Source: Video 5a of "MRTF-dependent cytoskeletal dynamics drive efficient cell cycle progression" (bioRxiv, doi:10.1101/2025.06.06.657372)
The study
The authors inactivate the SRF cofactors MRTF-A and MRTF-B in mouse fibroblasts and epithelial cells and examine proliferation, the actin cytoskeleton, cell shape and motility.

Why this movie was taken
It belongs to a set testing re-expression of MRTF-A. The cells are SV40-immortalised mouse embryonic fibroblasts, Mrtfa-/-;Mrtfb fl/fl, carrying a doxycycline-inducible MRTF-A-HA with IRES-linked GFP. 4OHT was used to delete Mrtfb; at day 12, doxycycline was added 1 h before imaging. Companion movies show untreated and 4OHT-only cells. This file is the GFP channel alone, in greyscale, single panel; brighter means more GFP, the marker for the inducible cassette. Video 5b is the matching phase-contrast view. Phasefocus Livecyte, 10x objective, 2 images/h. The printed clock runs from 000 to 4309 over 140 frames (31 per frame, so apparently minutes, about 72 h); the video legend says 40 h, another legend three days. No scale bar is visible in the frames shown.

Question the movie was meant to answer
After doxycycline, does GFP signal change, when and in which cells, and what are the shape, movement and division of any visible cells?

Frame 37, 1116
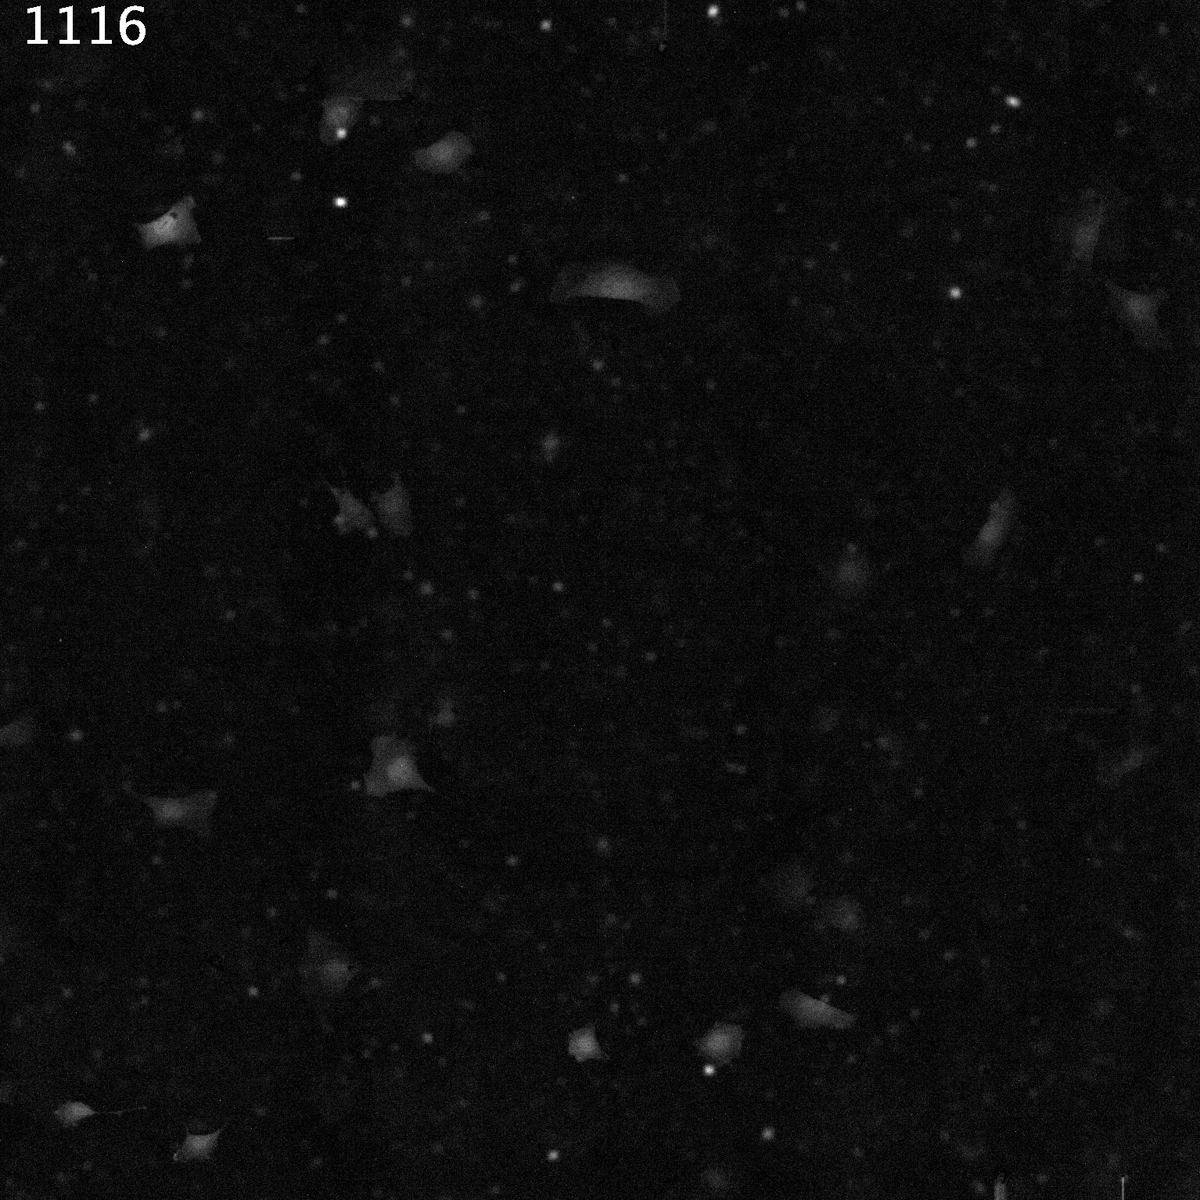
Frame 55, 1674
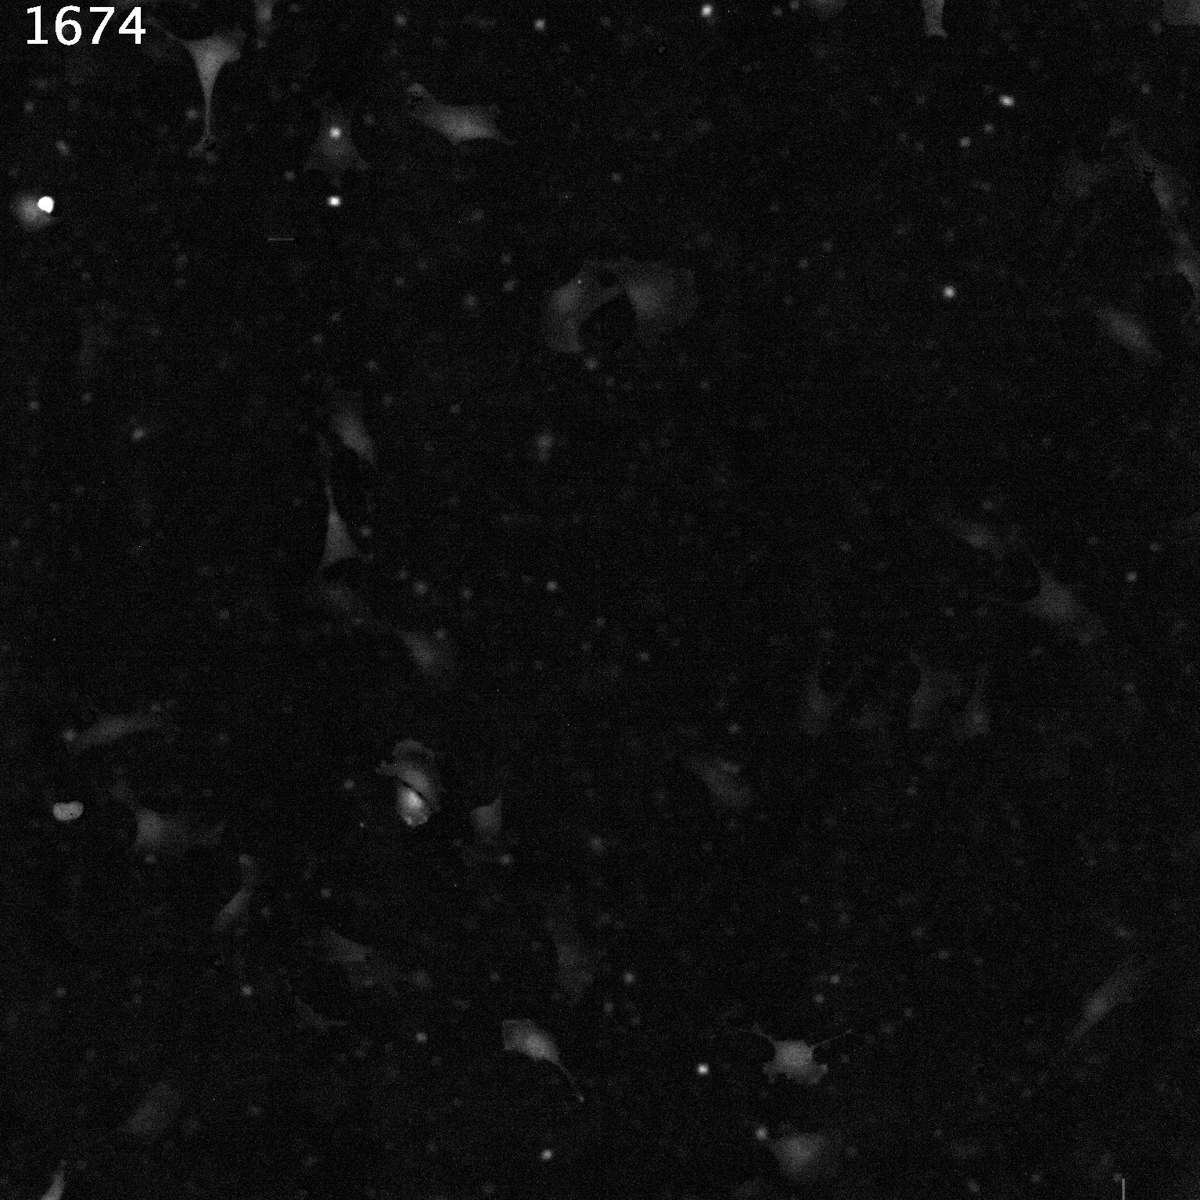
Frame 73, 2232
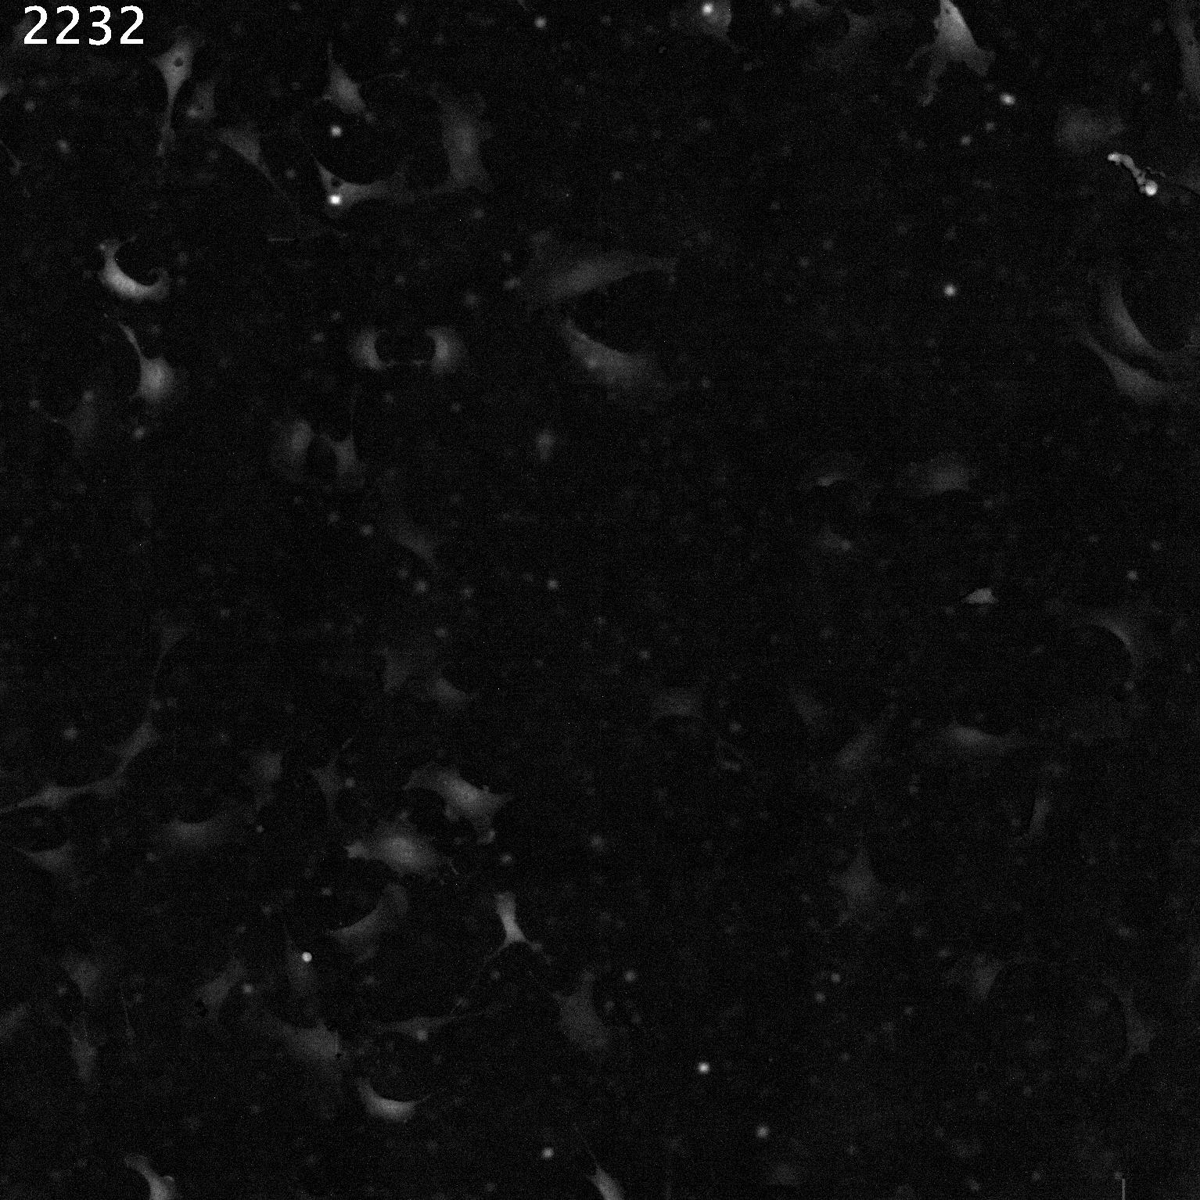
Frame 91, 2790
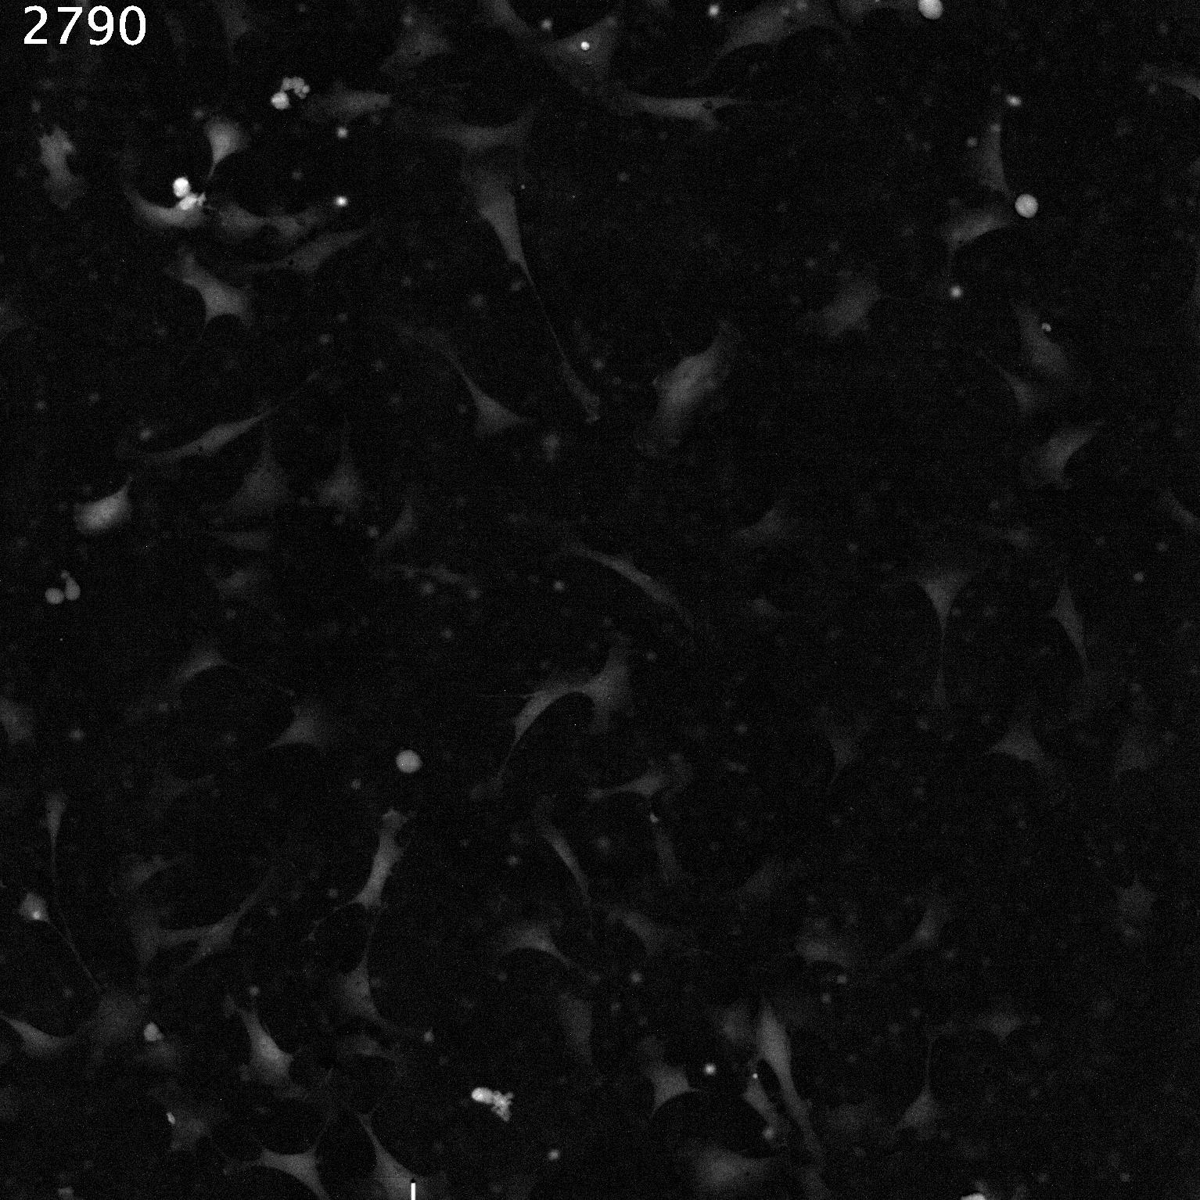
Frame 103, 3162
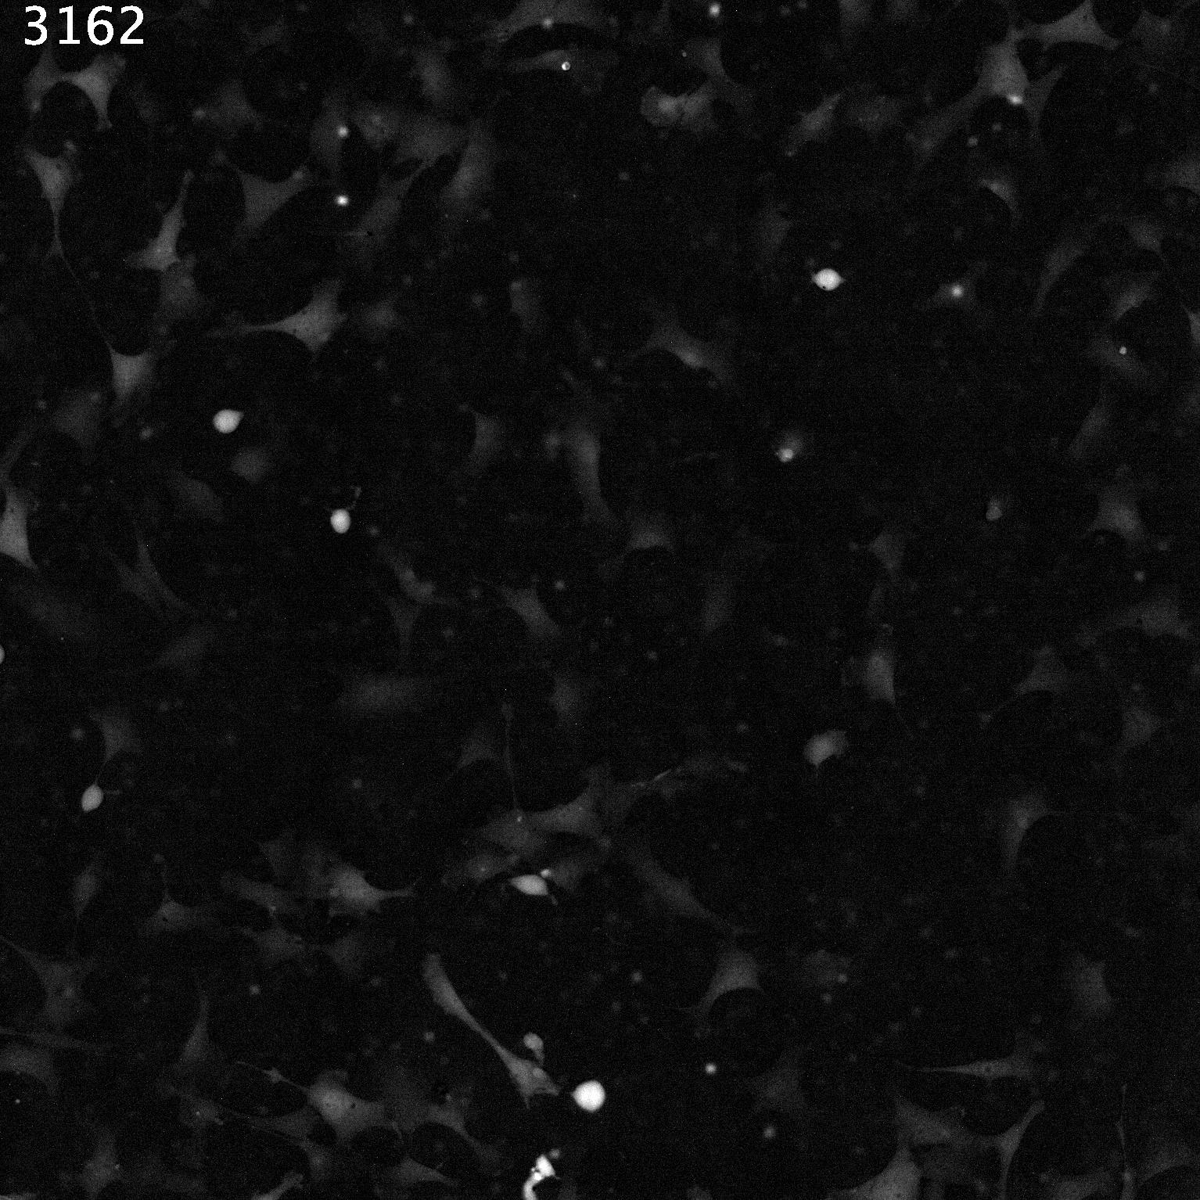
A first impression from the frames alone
Mitotic exit takes two forms: clean smooth doublets, or ragged blebs and beaded strings several cell diameters long, and the difference may not follow GFP level. The frames show the bright cell at 961 splitting into two smooth lobes. A much fainter neighbouring object appears as a ring at 961 and a wavy thread at 1085. Later, many divisions pass through beaded chains that give way to spread cells. Bleb formation from cortical contractility is established, and tubular processes can pearl when membrane tension is high. I infer that these cells leave mitosis with an imbalance between contractility and membrane-cortex attachment. My notes leaned toward MRTF-A strengthening contraction. If the faint early thread is a blebbing division, the trait may already exist at low cassette expression and come from MRTF loss or SV40 large T instead.

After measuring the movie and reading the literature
Cells with restored MRTF-A often divide raggedly
In the one filmed field of fibroblasts given MRTF-A back, 50 of 63 divisions scored by eye passed through a ragged or string-of-beads shape, against 13 of 45 in untreated, 5 of 12 in unrescued and 9 of 39 in wild-type cells, but automated measures confirm the excess only over untreated cells and the cause is untested.

What is missing comes first. There is one re-expression field, no doxycycline-only control line, no myosin or membrane marker, and one frame per 31 min. Automated shape measures separate 5b from untreated cells, but not significantly from 4OHT-only cells (n=19) or, at usable thresholds, from wild type.

Fibroblasts leaving mitosis pinch in two while their surface softens and they grip the dish again. Small polar blebs are normal then, as in HeLa cells (PMC8065111). Here, cells lacking both MRTFs regain MRTF-A, and many divisions look more ragged than that.

Both reported forms are real. A smooth doublet at frame 32 becomes two daughters. A string of beads at frame 96 follows a round cell at 95 and resolves into two spread cells at 97-99; another, at 104, does much the same. Of 11 chains followed, at least four clearly give two spread daughters. The early faint case was misread: ring and thread are two neighbouring cells, probably sisters, each dividing raggedly.

I took cells in their last round frame and scored the next frame with movie labels hidden. Irregular divisions were 24 of 31 in 5b, 5 of 26 untreated and 5 of 22 4OHT-only. A larger, partly overlapping sample gave 50 of 63, 13 of 45 and 5 of 12, with 9 of 39 in wild type and 0 of 7 in Mrtfab-/-. Long chains by eye were 11 in 5b and one in wild type. Crowding does not explain it: 44 of 55 against 7 of 25 at low density. Against this, an automated reach above three cell diameters is as rare in 5b (4 of 98) as in untreated cells (8 of 231) and commoner in wild type (7 of 62).

Within 5b, reach does not track GFP. Smooth divisions are dimmer by eye-scored class, 87 against 137, with overlap; yet one irregular division had almost no GFP, and 5 of 6 before frame 60 were already irregular. So the reader's doubt about GFP level is partly right. Its idea that MRTF loss or SV40 is the source has no visual support, but is not excluded.

The frequency difference is seen; cause and mechanism are inferred. MRTF-A might raise contractility against membrane attachment, or strengthen adhesion so that daughters are drawn along retraction fibres; stress fibres do return in Figure S6A. A dish, doxycycline or scorer effect remains possible.

I found no mention in the preprint or published passages searched or Figures 3, S3 and S6. Decisive tests: further 1F2, 1F5 and 1B2 fields, doxycycline on cassette-free cells, and imaging every 1-2 min with myosin or ROCK inhibition.

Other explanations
1. Sampling: at 31 min per frame smooth and ragged may be successive stages. Likely contributes to the two 'forms' inside 5b; the same sampling rule was used in all movies, so a frequency difference then means a ragged or longer ragged stage. About 0.2 as sole cause of the two forms. 2. Field, dish, doxycycline or scorer effect without MRTF-A: about 0.35; single field, no dox-only cell line, one scorer who had seen the movies. 3. Adhesion or retraction-fibre route rather than cortical blebbing: about 0.4 as mechanism if MRTF-A is the cause; not tested. 4. MRTF loss or SV40 large T as main driver: about 0.12; visual counts in 4b (5/22, 5/12) and Video 2 (0/7) oppose it, automated 4b (n=19) does not. 5. Apoptotic fragments: about 0.05 of scored events; the bright phase had to end within three frames and followed strings mostly spread; no caspase label. 6. Display scaling: unlikely for 3b, 4b, 5b; real for wild-type Video 1, so that comparison rests on the eye alone.

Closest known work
Nearest opened: PMC8065111 (by keyword). HeLa anaphase cells bleb at the poles normally and DIAPH1 loss increases blebbing. Same kind of event; different cells and perturbation, no MRTF, no long bead chains in the passages read. PMC12813672 (opened by keyword): published source; same cells, contractility and rescue, no mitotic shape found. Abstracts only, not opened: PMC8490981 (cortex polarisation at mitotic exit), PMC2923620 (dLRCH stabilises the dividing cortex), PMC12448316 (active Mrtfa, myosin II and apical constriction in Xenopus). Left as new: an excess of ragged or beaded mitotic exit in one MRTF-A re-expression field, by eye.

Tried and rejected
Ring and thread as one object: rejected, two neighbouring cells dividing separately. Graded dependence on GFP, time or mitotic size: extent shows none; smooth divisions dimmer by eye. Crowding: the 5b v 3b difference stays at low density. Long reach as the marker of 5b: fails, extent >3 is 4/98 in 5b, 8/231 in 3b and 7/62 in wild type. Automated wild-type comparison: not reliable at low thresholds and null at high ones. Limits: one scorer; labels hidden but contrast and crowding can hint at the movie; ambiguous cases; the samples overlap; in the first sample 3b was drawn from frames before 75 and 5b before 115; p values treat sisters and cells of one field as independent.

